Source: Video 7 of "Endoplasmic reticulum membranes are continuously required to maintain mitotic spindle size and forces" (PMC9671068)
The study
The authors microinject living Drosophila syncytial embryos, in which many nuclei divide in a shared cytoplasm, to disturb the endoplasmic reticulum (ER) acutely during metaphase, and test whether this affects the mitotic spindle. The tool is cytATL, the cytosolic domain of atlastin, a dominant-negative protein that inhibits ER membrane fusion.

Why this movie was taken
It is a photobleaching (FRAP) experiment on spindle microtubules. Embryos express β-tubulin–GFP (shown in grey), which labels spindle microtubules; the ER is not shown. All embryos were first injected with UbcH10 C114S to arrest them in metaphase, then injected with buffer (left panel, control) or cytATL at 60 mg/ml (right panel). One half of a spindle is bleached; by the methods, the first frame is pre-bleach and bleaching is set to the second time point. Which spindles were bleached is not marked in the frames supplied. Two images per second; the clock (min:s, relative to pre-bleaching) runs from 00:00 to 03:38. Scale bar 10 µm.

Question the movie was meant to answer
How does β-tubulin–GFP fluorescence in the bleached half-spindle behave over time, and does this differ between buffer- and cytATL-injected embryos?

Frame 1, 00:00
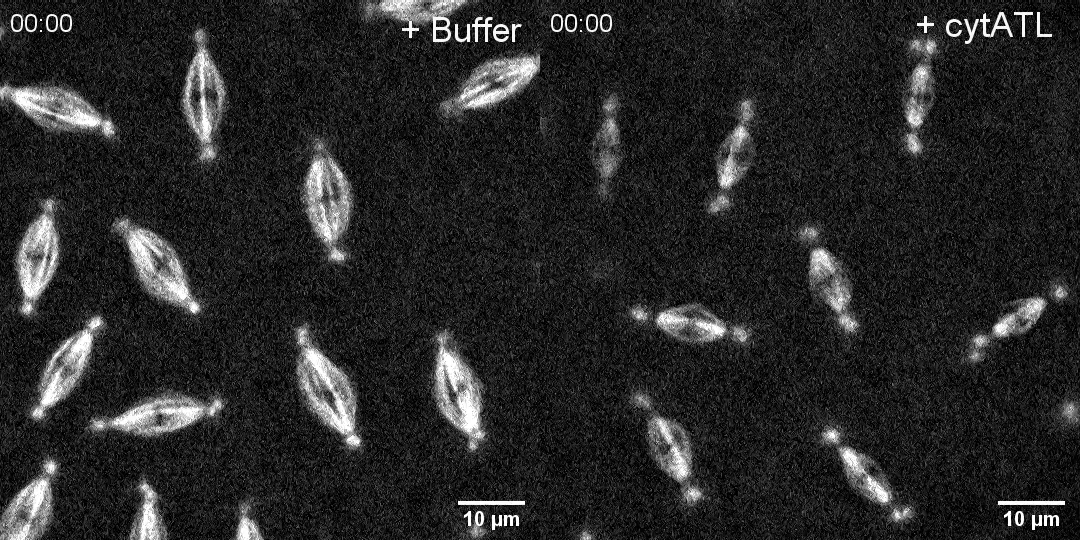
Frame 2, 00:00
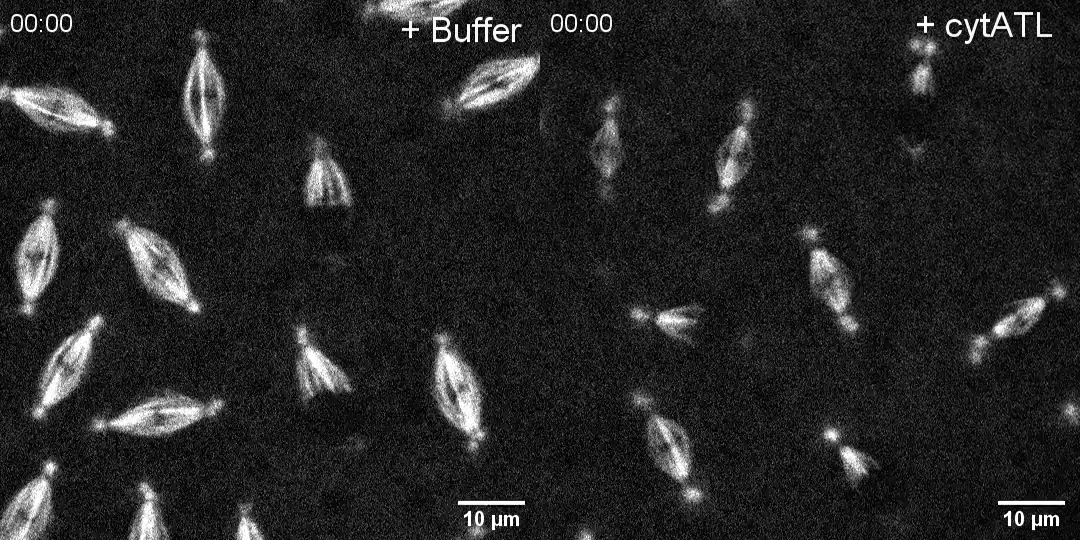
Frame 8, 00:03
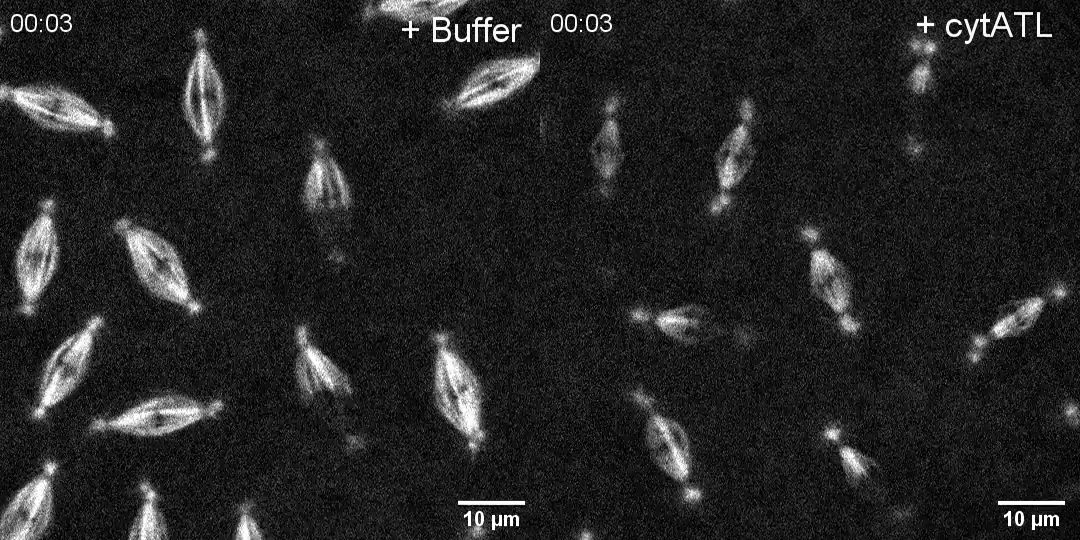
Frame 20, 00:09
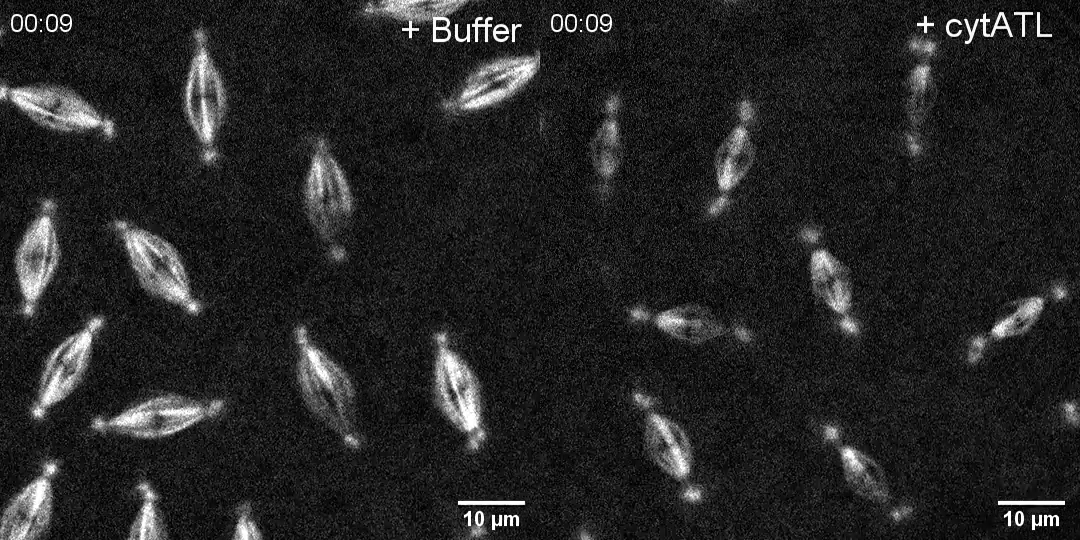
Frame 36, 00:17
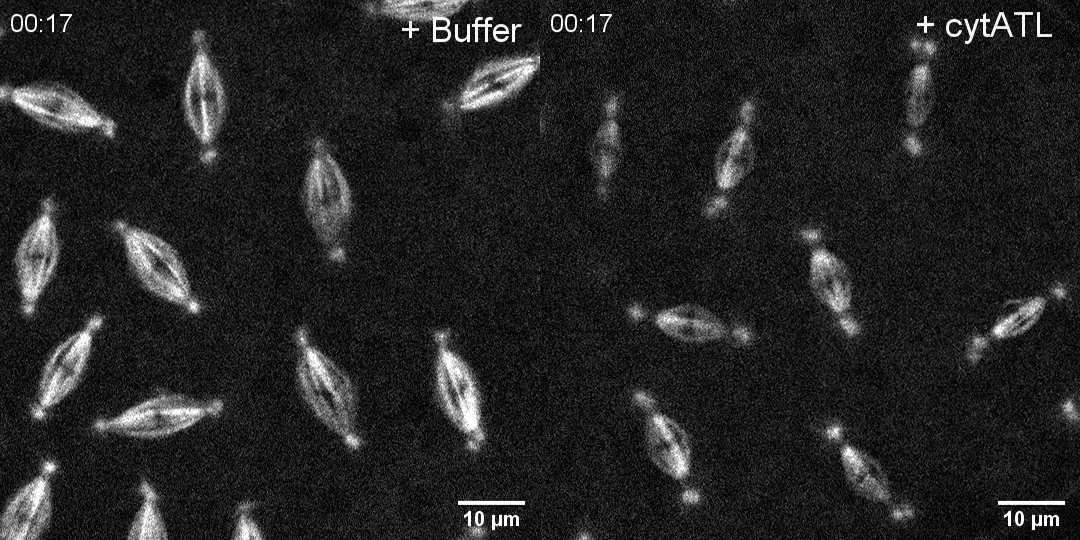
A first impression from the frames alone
Paired tubulin foci at cytATL poles move steadily apart while the metaphase block holds. Frames: the two widest pairs go from about 2 to 4 µm and a third from about 1.6 to 3.2 µm over 3.6 min. A pole that first looks single later shows two foci, while a clear pair at one buffer pole stays near 1.5-1.8 µm for nearly all of the movie. The side spindle was not bleached and the top pair sits at the unbleached pole, so laser damage is not required. Established: fly centrioles normally disengage late in mitosis, after APC/C activity. Inference: centrosomes are splitting or fragmenting without mitotic exit, either because disturbed ER weakens pole cohesion or because this embryo has been arrested longer. The background does not predict this.

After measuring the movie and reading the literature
Spindle poles split when nearby ER is disrupted
In one arrested fly embryo whose endoplasmic reticulum was disrupted, 7 of 11 measurable spindle poles showed two tubulin spots moving apart over minutes; the source paper already reports this pole splitting and attributes it to centriole pairs coming apart.

What this movie cannot test comes first: it has one embryo per condition, one focal plane, no centriole marker and no stated time since injection. It shows that tubulin foci separate, not why.

The separation is real. In the cytATL embryo 11 of 15 fitted poles gave a resolvable pair, and 7 of those 11 widened at 0.15 µm/min or more. The three widest went from 2.20 to 3.82, 2.40 to 3.86 and 1.69 to 3.08 µm. A tighter fit applied identically to both panels gives the same seven. Four pairs barely widened, and motion was uneven rather than steady. In buffer only two pairs could be tracked reliably, and neither widened: about 1.3 to 1.4 µm, and 1.8 to 1.5 µm. A third buffer pair gave contradictory fits, so the control is small.

Artefacts are poor explanations. Pairs are present before the bleach and on unbleached spindles, no frames repeat, and whole-field registration cannot widen only some pairs. Rotation in depth is possible at individual poles and cannot be excluded without a z-stack, but is unlikely at seven.

The effect recurs in one of two other movies. In Video 6 about four cytATL poles look double near 9 min by eye, while buffer poles stay compact. The single cytATL spindle in Video 8 shows no clear split. Penetrance is therefore partial.

The first reader left open ER disturbance or longer arrest. The paper's comparison at a fixed 10 min supports the ER treatment, but Fig 4G also shows short, roughly 1 µm splits in nearly half of buffer measurements. The claim that survives is narrow: cytATL makes wide splits more frequent; it is not shown to be needed for splitting. Mitotic delay alone separates centrioles in human cells, but through APC/C activity (PMC5474744), which is blocked here. Fragmentation without centriole separation is made less likely by the two PACT spots in Fig S6.

The source paper already reports this. Its text describes more frequent centrosome splitting as centriole disengagement, Fig 4G plots distances, Fig S6 supplies the centriole marker, and the review history explains that a reviewer prompted it and that not all embryos show it. The other figures opened (3, 5, S2, S5, graphical abstract) do not add a time course.

What remains is a rate of about 0.15-0.5 µm/min in one embryo. The observation holds; the finding belongs to the paper.

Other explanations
1) Longer arrest in this embryo, with cytATL incidental: about 12%. For: short pairs occur in buffer too; mitotic delay causes time-dependent disengagement in RPE1 cells (PMC5474744); arrest time is not given for Video 7. Against: Fig 4G and Video 6 compare conditions at the same time after the second injection; the RPE1 effect needs APC/C activity, which is blocked here.
2) Pericentriolar fragmentation without centriole separation: about 6%. For: no centriole marker here. Against: paired PACT spots in Fig S6 (one example shown per condition).
3) Rotation of fixed pairs into the focal plane as the main cause: about 5%. For: single plane; the outer focus dims at two poles (94 to 60 and 98 to 68), so focus does change. Against: 7 pairs widen, up to nearly 4 µm.
4) Laser damage: about 1%. Pairs precede the bleach and unbleached spindles widen.
5) Registration error: below 1%. A whole-field rigid shift cannot widen only some pairs.

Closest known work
PMC9671068 (source, opened): nearest; same phenotype, same treatment, centriole marker and distance histogram. Left as new: only a time course in one embryo.
PMC5474744 (opened at passages): disengagement and fragmentation during mitotic delay in human RPE1 cells; depends on APC/C and separase, no ER disruption.
PMC10690056 (opened at passages): Rab1 loss in Drosophila embryos alters ER, giving mini-spindles and weak centrosome maturation; the passages read do not describe pole splitting.
PMC4583256 (search opening only): pericentriolar material integrity holds centriole pairs together in M phase; no ER.
PMC13380966 (search opening only): C. elegans centriculum, ER-derived membrane affecting centrosome structure.

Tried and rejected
First two-Gaussian fits of buffer poles took in the spindle body and were discarded; LoG peaks and a tighter fit common to both panels replaced them. The common fit still fails on one buffer pair (9 px) and at the end of another (9 px). Four cytATL poles were dropped as failed or unresolved. Repeated frames and laser damage were ruled out. Video 8 gives no clear split. Video 6 splits were counted by eye only.

